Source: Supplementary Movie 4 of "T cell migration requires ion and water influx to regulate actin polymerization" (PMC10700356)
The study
The authors use mutations and inhibitors to test what the kinase WNK1, ion transporters and water channels do when mouse CD4+ T cells migrate in response to the chemokine CCL21.

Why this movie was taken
To view the plasma membrane and F-actin together in living cells. Naive mouse CD4+ T cells expressing LifeAct-eGFP (F-actin, cyan) were stained with CellMask Orange (plasma membrane, magenta) and placed under CCL21-containing agarose on ICAM-1-coated glass. Three panels, labelled in the frames: left, vehicle; middle, SLC12A2i (bumetanide, inhibitor of the ion co-transporter SLC12A2); right, AQP3i (DFP00173, inhibitor of the water channel AQP3). Super-resolution iSIM, a single z-plane near the coverslip, both colours taken simultaneously. Images were taken every 250 ms; the printed clock (given as s:ms) runs from 00:00 to 12:05, so about 12 s; the exact reading of the digits after the colon is unsure. Scale bar 5 µm. No arrow marks the direction of migration.

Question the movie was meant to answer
How are F-actin and the plasma membrane arranged relative to each other around a migrating T cell, and does this differ between treatments?

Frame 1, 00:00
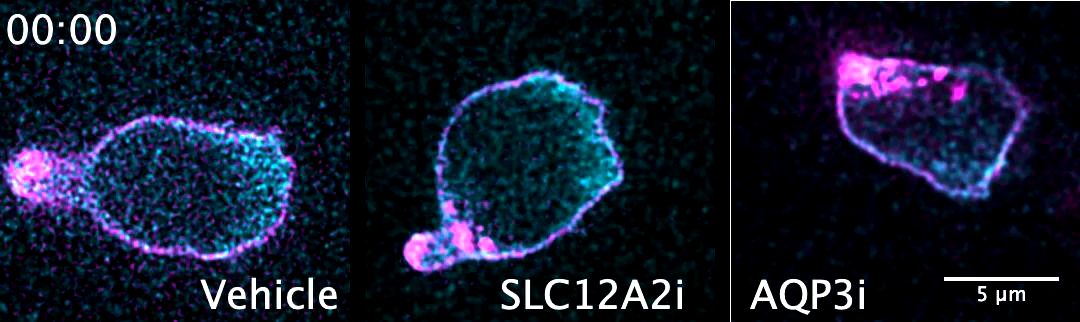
Each panel holds one naive CD4+ T cell squeezed between ICAM-1-coated glass and agarose. CCL21 acts through CCR7 to polarise such cells: in T cells generally, Rac-driven actin polymerisation extends a thin front, LFA-1 grips ICAM-1, and myosin contracts the uropod behind. Polymerising filaments need room to add subunits beneath the membrane. The experiment asks whether ion entry through SLC12A2, with water following through AQP3, helps provide that room, perhaps by local swelling that lifts membrane off the cortex. If so, blocking either protein should keep membrane and F-actin tightly apposed at the front.

All three cells are already polarised. The vehicle cell has a narrow, CellMask-rich uropod, and LifeAct is enriched at the opposite, broad end, the presumed front. There the close-up shows CellMask lying partly outside the LifeAct signal, whereas the two largely coincide along the flanks. The SLC12A2i cell also keeps a uropod knob and an F-actin-rich opposite margin, and the AQP3i cell has F-actin opposite its CellMask-rich end, so neither inhibitor has abolished polarity. Bright CellMask bodies near the rear of both treated cells are probably folded or endocytosed membrane. One frame cannot show movement, or whether the vehicle's front separation persists.

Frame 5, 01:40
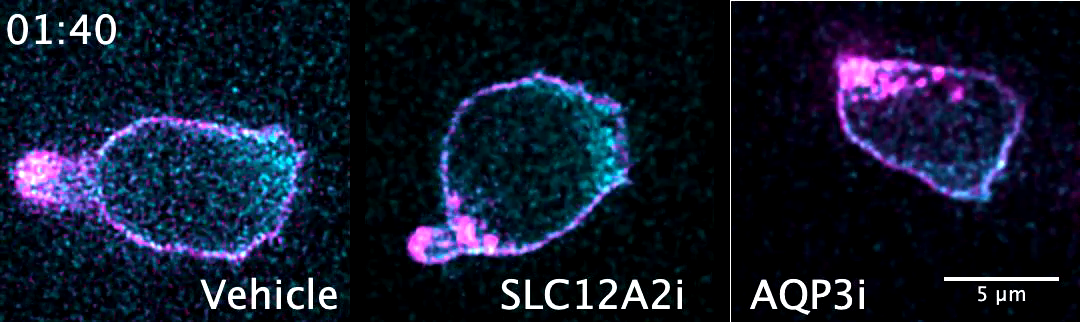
The vehicle and SLC12A2i cells are migrating. Front, cell-body rear and uropod shift the same way, confirming the F-actin-rich margin as the leading side. At 250 ms per image this interval is about 1 s, and the vehicle front gains roughly 0.5 µm. The AQP3i cell barely moves, but one cell over one second cannot establish a drug effect.

The SLC12A2i cell advances mainly by filling in the concave part of its front, by almost 0.9 µm, while its most forward point gains only about 0.3 µm. LifeAct gathers into a band there, probably by actin polymerisation. In the latest image, CellMask there lies over half a micrometre outside the LifeAct band, while the two coincide along the flank. Membrane can therefore run ahead of dense F-actin despite bumetanide, contrary to the simple expectation of constant apposition. Incomplete inhibition, a pressure-driven bleb, or a thin, tilted edge could explain this; whether actin refills the gap will help distinguish them.

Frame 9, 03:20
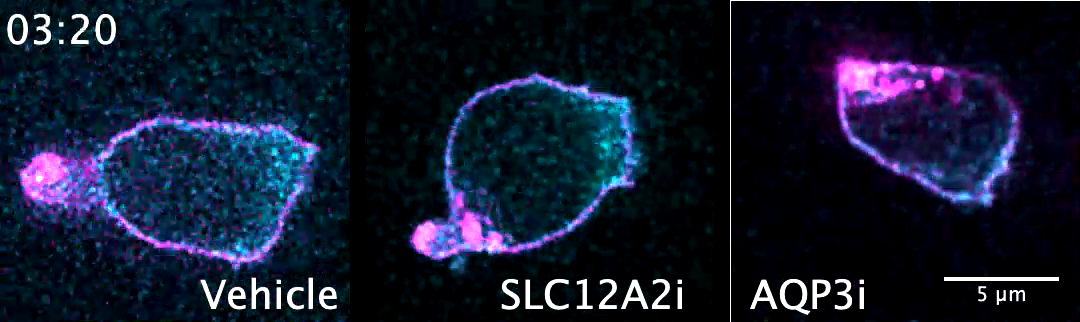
In the bumetanide (SLC12A2i) cell, F-actin is now catching up with the membrane that had run ahead of it. At the start, CellMask led the dense LifeAct band by over half a micrometre. Within about 0.75 s LifeAct also lines that membrane, while a looser F-actin band persists behind. The front straightens and advances by roughly half a micrometre. Probably the membrane moved first and filaments then assembled beneath it, as also happens when a bleb rebuilds its cortex. By the last image weak LifeAct also lies about 0.3 µm beyond the CellMask line; F-actin cannot lie outside the membrane, so this line is probably not the true leading edge, and a thin, tilted sheet may already extend past it.

The vehicle cell keeps migrating: its front draws into a point, gaining roughly half a micrometre, and its uropod follows. CellMask outlines the tip ahead of the dense LifeAct, so its front separation persists so far.

The AQP3i cell keeps its rear in place but begins to reshape its front: the side away from its LifeAct-rich corner draws back by about 0.3 µm while the margin on both sides of that corner fills out by 0.2–0.3 µm. Membrane and F-actin coincide there. That fits tight apposition, but a slowly moving edge might show the same.

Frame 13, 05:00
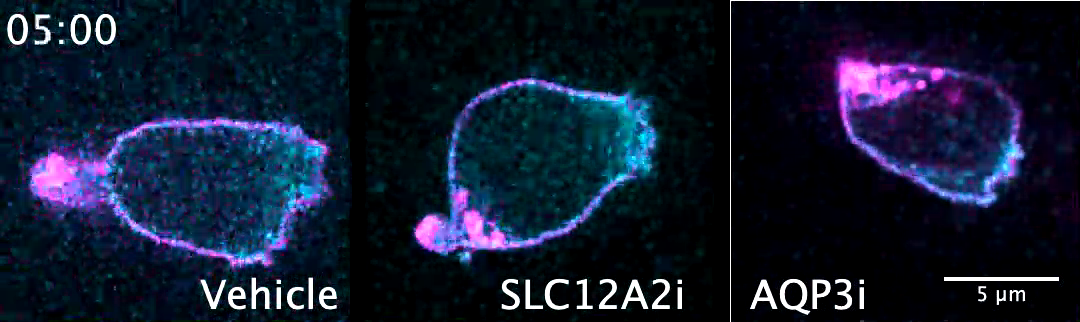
The SLC12A2i (bumetanide) cell now pushes out a broad, F-actin-filled protrusion. Its front gains about 1 µm, mostly in the last three image steps, while the uropod moves only about 0.3 µm, so the cell lengthens. LifeAct fills the new lobe up to its rim, where CellMask is faint and patchy, with no clear membrane-only gap. This looks like actin polymerisation pushing directly on the membrane rather than the membrane-first advance seen earlier, and it shows that bumetanide has not stopped protrusion here. The old CellMask line fades as the lobe fills, as expected if the lobe began as a thin sheet with too little membrane in the focal plane to show up.

The vehicle cell replaces its point with a blunt lobe: the margin beside the point fills by up to 0.9 µm, while the tip and uropod each advance roughly half a micrometre. LifeAct reaches into the lobe, while CellMask still edges parts of its rim.

The AQP3i cell's rear tip stays put, but a small LifeAct-rich bump pushes out by about 0.45 µm beside its front corner. CellMask starts closely apposed to it, but by the last image lies roughly 0.2–0.3 µm outside the dense LifeAct along part of the bump. Membrane can therefore stand off from dense F-actin despite the AQP3 inhibitor.

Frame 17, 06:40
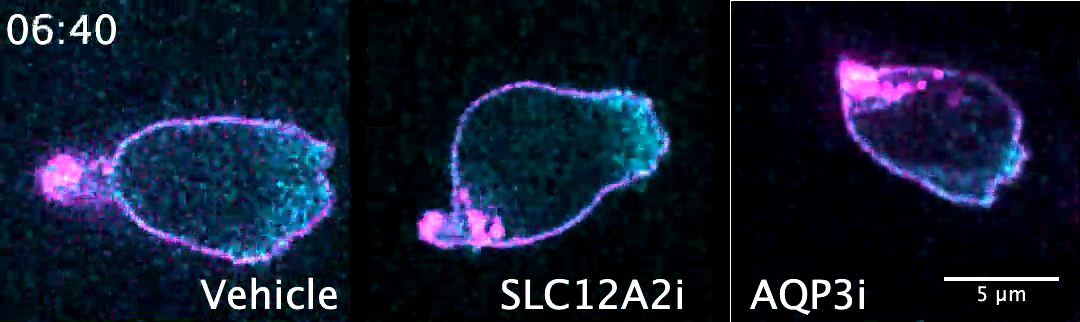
The vehicle cell is widening its front: beside the lobe already present, the indented shoulder pushes outward by up to roughly 0.9 µm (about 1.5 µm along the cell axis) into a second, rounded lobe, leaving a shallow cleft between them. The uropod advances about 0.2 µm, so the cell keeps translocating. LifeAct spreads through the new lobe as a loose meshwork, while CellMask forms a thin outline just outside it. Actin therefore follows closely behind the membrane, leaving a narrow margin rather than a large empty bleb. That would fit local swelling making room for filament growth, but the images show only the arrangement, not water entry or pressure.

The SLC12A2i cell's lobe gains a further 0.6 µm or so and its ragged rim rounds off. LifeAct still reaches the edge, supporting protrusion with close apposition, while the uropod moves only about 0.2 µm and the cell lengthens.

The AQP3i cell's bump extends about 0.3 µm, yet its rear tip stays fixed. The bump is packed with LifeAct, but CellMask now outlines its rim about 0.2–0.4 µm outside the densest F-actin, a spacing like that at the vehicle front. Its front can thus still assemble actin and hold membrane ahead of it locally, without whole-cell movement so far.

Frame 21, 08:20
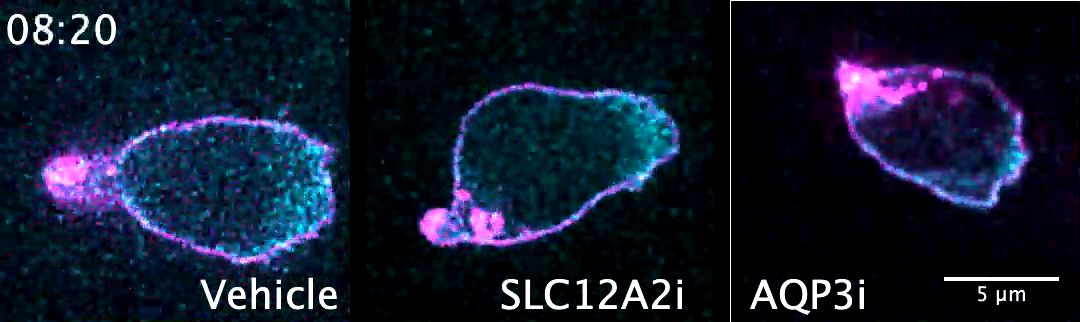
The SLC12A2i (bumetanide) cell keeps extending its lobe, now by narrowing it into a rounded nose. The tip gains about 0.4 µm at a steady pace, while the uropod barely moves. LifeAct follows close behind the membrane during the advance, consistent with actin-driven protrusion. In the last image, CellMask at the very tip lies about 0.3 µm outside the dense LifeAct, so membrane may again be slightly ahead of actin. A single image cannot separate that from a thinning actin meshwork or a tilted edge, but it again argues against constant tight apposition in this cell.

The vehicle cell pulls its rear forward: the uropod and rear body advance roughly 0.3 µm while the front gains little, so it shortens slightly. Myosin contraction probably drives this. LifeAct spreads behind the blunt front as the cleft flattens.

The AQP3i cell's rear tip stays fixed and its bump stops growing. A thin CellMask rim remains about 0.1–0.3 µm outside the bump's densest LifeAct, whereas the two coincide at the neighbouring front corner. Membrane standing off from F-actin therefore does not by itself make this edge advance.

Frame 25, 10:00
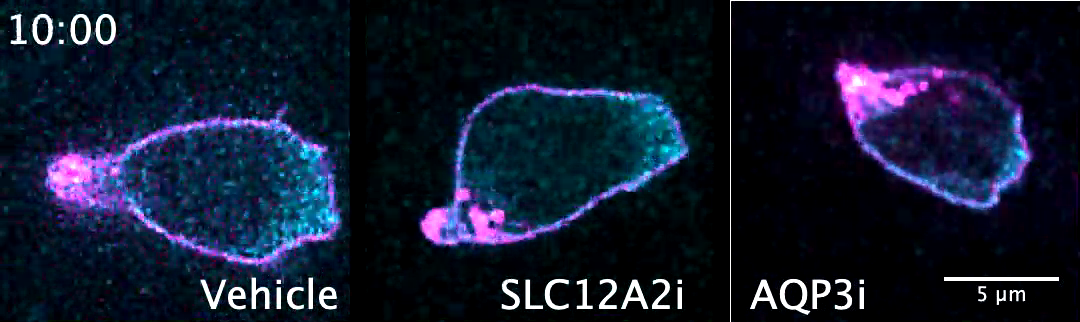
The bumetanide (SLC12A2i) cell is still pushing its front forward and is now broadening and turning it. The tip gains another 0.4 µm or so, fairly steadily, and sharpens toward one side. The shoulder beside it and the concave flank fill out by about 0.3 µm, while the uropod stays put. The membrane lead at the tip persists briefly, then LifeAct moves up to much of the new rim, leaving only a narrow, patchy margin. This again looks like actin catching up within about a second, so bumetanide has removed neither membrane-first advance nor refilling here. A thin, tilted edge could still mimic the gap.

The vehicle cell squares off its front: one corner pushes out by roughly half a micrometre while the opposite corner draws back by about 0.3 µm, and the uropod advances about 0.2 µm. Protrusion is thus shifting across the front. CellMask still outlines the front just beyond the loose LifeAct meshwork, so its separation persists.

The AQP3i cell hardly advances. Its rear tip is fixed, although the flank beside it creeps inward by about 0.15 µm, so the rear is narrowing. At the bump CellMask still lies roughly 0.2 µm outside the dense LifeAct, so blocking AQP3 has not simply closed the gap in this cell; incomplete inhibition or a tilted edge could explain it.

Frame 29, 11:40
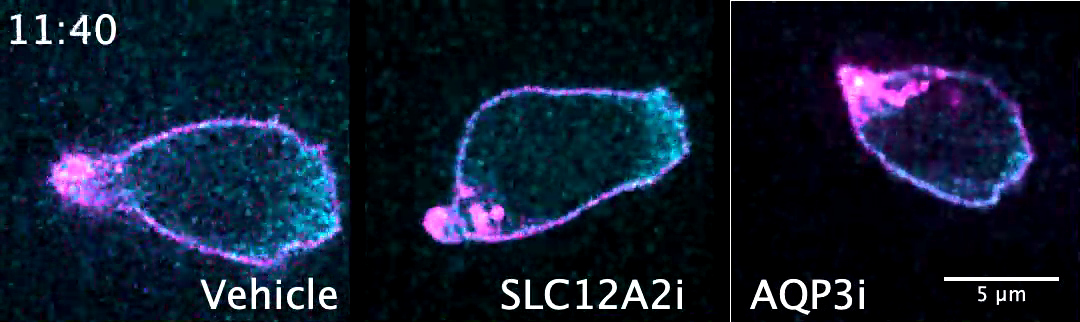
The SLC12A2i (bumetanide) cell is broadening its front by assembling actin beside the stalled tip. The shoulder advances by roughly half a micrometre and the adjoining corner pushes out sideways, so the point becomes a blunt front while the uropod stays put. LifeAct thickens into a dense band reaching the shoulder rim, probably as filaments assemble close to the membrane. At the corner LifeAct even exceeds the CellMask line, so membrane there must be too thin or tilted to resolve; a slim CellMask margin remains only near the tip.

The vehicle cell keeps creeping: its uropod advances only about 0.1 µm and its leading corner hardly at all, while the margin beside that corner fills by up to 0.4 µm. CellMask still edges parts of the front beyond the loose LifeAct meshwork.

The AQP3i cell's rear tip remains fixed, while the margin beside its bump fills by about 0.2 µm and the bump blends into a smoother front. A thin CellMask rim still lies about 0.2 µm outside the densest LifeAct at the former bump. Across the movie, front separation is most persistent in vehicle, intermittent with bumetanide, and in the AQP3i cell absent at first but present once the bump forms. One cell each, moving at different speeds, cannot establish drug effects.

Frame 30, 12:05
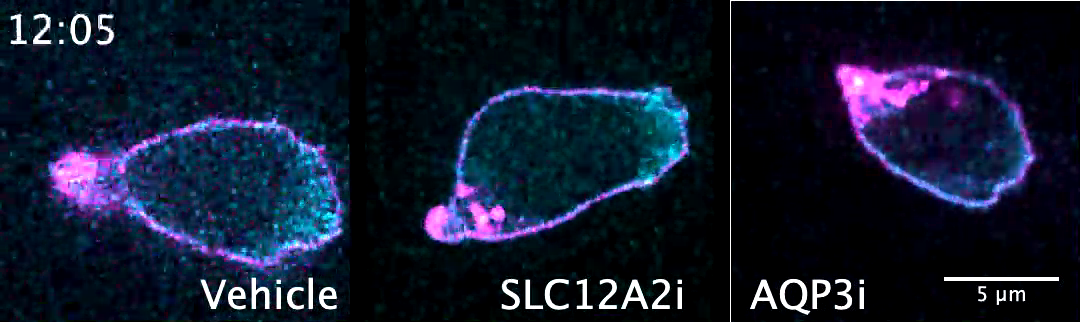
None of the three cells visibly moves or changes shape over this last interval, which is a single image step, nominally 250 ms. The vehicle uropod crept only about 0.1 µm over the previous interval of roughly a second, so its expected advance here is below what these images can resolve. Its uropod stays put, and the altered texture within it is mostly compression and noise, so it does not show membrane remodelling.

The membrane and actin arrangements at each front also hold. In the vehicle cell, CellMask still edges parts of the front beyond a loose LifeAct meshwork. The bumetanide cell's dense LifeAct band remains behind its blunt front, with only a slim CellMask margin. The AQP3i cell keeps a CellMask rim along its front margin, now only about 0.1 µm beyond the LifeAct, although its LifeAct texture is too smoothed here to measure well. These arrangements therefore outlast one image, even though the gaps in the bumetanide cell opened and refilled over about a second. The movie is compatible with water entry making room for actin, but does not measure swelling and does not show separation lost under either inhibitor.

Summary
Under confinement, CCL21-polarised T cells advance by assembling F-actin at the front, gripping ICAM-1 and contracting the uropod. WNK1-linked ion entry through SLC12A2, with water following through AQP3, is proposed to lift front membrane so that filaments can grow (PMC13760500).

The vehicle cell moves both ends about 2 µm by 12:05. Its front forms a point (03:20), then a cleft pair of lobes (06:40), then a blunt edge (10:00).

The bumetanide cell's membrane leads F-actin at 01:40 and F-actin catches up by 03:20. It then pushes out an actin-filled lobe from 05:00, gaining nearly 3 µm at the front but only about 1 µm at the uropod. It therefore lengthens and narrows.

The AQP3i cell's rear tip stays put, but its front turns: one side draws back while a LifeAct-rich bump grows beside the corner (05:00–06:40) and later smooths, gaining up to about 1.2 µm overall. All three remain polarised. Each cell's in-plane area changes by no more than about 5%, so no large change in footprint accompanies these shape changes.

The clock adds 25 units per image and carries at 60, so 250 ms images would imply about 7 s in total, not 12 s; speeds are uncertain accordingly.

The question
The movie answers this partly. Along the flanks, CellMask and LifeAct peaks coincide within about 0.05 µm in all three cells. At the vehicle front, CellMask lies roughly 0.3–0.6 µm outside the dense LifeAct meshwork throughout. In the bumetanide cell, separation is intermittent: clear at 01:40, nearly closed at 03:20, unclear at the faint rim at 05:00, about 0.3 µm or more at the tip at 08:20, and narrow and patchy afterwards. In the AQP3i cell the two coincide up to 03:20, but CellMask leads LifeAct by about 0.2–0.4 µm at the bump from 05:00 to 06:40 and by a thinner margin afterwards. Sparse LifeAct usually reaches close to the membrane, so these are offsets of dense F-actin rather than actin-free gaps.

In other work, WNK1-inhibited T cells have reduced front spacing, and hypo-osmotic medium partly restores migration (PMC13760500). Here neither inhibitor abolished separation in the cell shown; the AQP3i cell has it only at a local bump. One cell per treatment, differing speeds, thin or tilted edges and a single z-plane prevent a firm conclusion, and swelling was not measured.

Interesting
First, the bumetanide cell's front outruns its uropod, so the body lengthens from about 10 to 12 µm and narrows (00:00 versus 12:05) while its in-plane area stays near 55 µm². Rear detachment or contraction may lag, or this may be a normal stretch phase. Confidence is high for the shape change and low for a drug effect. Longer tracking of many cells, with myosin and LFA-1 imaging, would test it.

Second, the AQP3i cell narrows its rear without advancing its rear tip: the flank beside the tip draws in by about 0.5 µm while the CellMask-rich rear mass brightens, spreads along that flank and loses some separate bodies (00:00 to 12:05). Uropod formation before translocation could explain this, and an AQP3i cell in Supplementary Movie 5 travels about 19 µm in 2.25 min, so this inhibitor does not always prevent migration. Confidence is high for the narrowing and moderate for the membrane change, because bodies could move through the focal plane. Longer volumetric imaging with endosome markers would test it.

Third, the vehicle front shifts its protrusion from one corner to a neighbouring lobe (03:20 to 06:40), and the first corner later draws back (10:00). Local membrane lifting followed by actin filling might let the cell explore directions. Confidence is moderate for the shift and low for the mechanism. Edge kymographs combined with local volume or membrane-tension measurements would test the order of events.

